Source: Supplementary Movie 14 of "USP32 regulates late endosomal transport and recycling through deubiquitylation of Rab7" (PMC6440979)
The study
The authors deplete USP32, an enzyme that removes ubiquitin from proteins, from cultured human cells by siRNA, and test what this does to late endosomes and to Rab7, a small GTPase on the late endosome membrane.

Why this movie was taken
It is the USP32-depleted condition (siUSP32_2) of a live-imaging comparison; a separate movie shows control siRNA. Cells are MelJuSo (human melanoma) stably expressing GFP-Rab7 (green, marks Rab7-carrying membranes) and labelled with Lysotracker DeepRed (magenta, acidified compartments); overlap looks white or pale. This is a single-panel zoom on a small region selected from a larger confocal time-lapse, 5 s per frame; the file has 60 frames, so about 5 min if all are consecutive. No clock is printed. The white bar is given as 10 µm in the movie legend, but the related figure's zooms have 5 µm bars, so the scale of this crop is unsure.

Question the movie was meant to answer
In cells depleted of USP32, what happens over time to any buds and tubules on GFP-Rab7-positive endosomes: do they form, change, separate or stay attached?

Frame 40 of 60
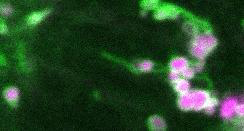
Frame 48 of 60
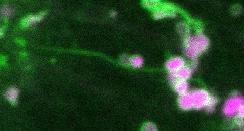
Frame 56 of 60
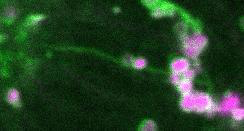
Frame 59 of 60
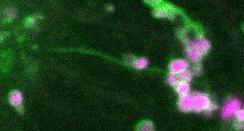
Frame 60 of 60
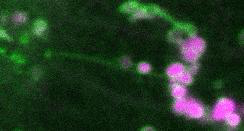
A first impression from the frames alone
A small vesicle appears against the Rab7-rich lobes and then leaves: a possible release event the notes missed. Frames show: no distinct spot is evident beside the lobes at frame 36. A dim pale spot touches or nearly touches them at frames 38-40, stands clear at 43-44, and lies much further off by 46. It then stays roughly parked until 59. Inference: a vesicle may have budded from the lobes, which would be an exception to the reading that nothing separates. A vesicle that only touched the lobes, or rose into focus beside them, would look the same. Its pale look suggests Rab7 plus some Lysotracker, unlike the nearly Lysotracker-free lobe it seems to leave.

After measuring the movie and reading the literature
Vesicle touches, returns to, then leaves cluster
In one cell lacking USP32, one small, mildly acidic vesicle appears against a cluster of swollen endosomes, seems to part, swings back and then moves away; whether it was cut off from the cluster or only touched it cannot be told from this movie.

This report rests on one vesicle in one cell. The test that would separate budding from contact, a neck during frames 37-41, was run and could not decide. Loss of membrane from the lobes, arrival from another depth and content exchange could not be tested.

What is seen. The vesicle is real: its Lysotracker signal is far above noise in 23 of 23 frames from 37 to 59, and it is not GFP leakage. It was not a separate object beside the lobes in frames 20-36. It first shows at frame 37 as a bump joined to the upper lobe, looks apart at 39, goes back to the upper lobe at 40 and merges with the lower lobe tip at 41. It is clear at 42, moves off by 45-46 and then wanders nearby until 59. The first reader missed the return. In frames 42-44 no link like the tubule remains; a planted one would have been found in 3 of 3.

What is inferred. I lean to a separate late endosome or lysosome that touched and left, at little better than even odds. The return, the change of lobe and the different colour from the upper lobe speak for it. Several measurements speak against it: it is never seen arriving, it appears at the lobe edge at near-full brightness, the lower lobe has a similar nominal colour, and its gap at frame 39 is not proven. A single release between frames 41 and 42 fits too. The missing neck afterwards fits both.

Other movies. In control Movie 13, one small Rab7 vesicle follows a similar touch-part-touch-part course by eye at frames 23-34. This shows that such paths are not special to USP32 loss, but it is one untracked event, not a rate. The region could not be located in full-field Movie 10.

The paper. The vesicle is visible, unlabelled, in the 100 s panel of Fig. 8a. The bars there already include a minority of buds and tubules that resolve after depletion, and the text says 'frequently'. Fig. 6, Supplementary Fig. 7 and the other passages read do not report the event. Even a true release would not contradict the paper. The nearest known work that I opened, PMC5026700, describes kissing of late endosomes and lysosomes and tubules that break off. Only this vesicle's path is new.

Deciding would need z-stacks at about 1 s or faster and blinded counts in both conditions.

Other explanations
(1) Bud or vesicle released from the lobes between f41 and f42, about 0.3. For: bump joined to a lobe at f37; 0 of 3 frames at 38-40 exclude a neck; clear afterwards; lower-lobe colour compatible. Against: moves back and changes lobe; colour unlike the upper lobe. Parent signal loss untestable: lobe green sum falls about 17% over f36-42 through bleaching and cropping, far more than the roughly 2% expected. (2) Vesicle rising into focus beside the lobes without contact, about 0.15: single plane, 5 s steps, abrupt onset; but it stays in view for 23 frames and overlaps two lobes in projection. (3) Noise, compression or bleed-through: excluded.

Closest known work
Nearest: PMC5026700 (opened, passages), live imaging of late endosome-lysosome kissing and fusion in NRK cells, with tubules that retract or break off. Same: brief contacts and break-off are ordinary late-endocytic behaviour. Differs: luminal dyes prove transfer; no USP32 loss. PMC6440979 (source, opened): same vesicle unlabelled in Fig. 8a, and a minority of resolved buds and tubules counted after depletion. PMC8186482 (opened, passages): tethering and pore formation in late endosome-lysosome kiss-and-run in HeLa; differs: mainly electron microscopy, SNARE knockouts. PMC9359993 and PMC5412567: search abstracts only, not opened. Left as new: only the described path of this one vesicle; no new mechanism.

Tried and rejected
Neck test at f38-40: undecidable, nulls without a neck spread from -16.8 to +29.5. Lobe-signal drop: swamped by bleaching, cropping and saturation. First automatic tracker lost the spot at f46 and misread lobe distances; not used for the path, retracked with seeds from inspection. Template match to full-field Movie 10: peaks 0.3-0.78, best only at the smallest scale and at changing sites. Absolute speed not given: scale ambiguous. A matched control-versus-depleted count of contacts was not made.

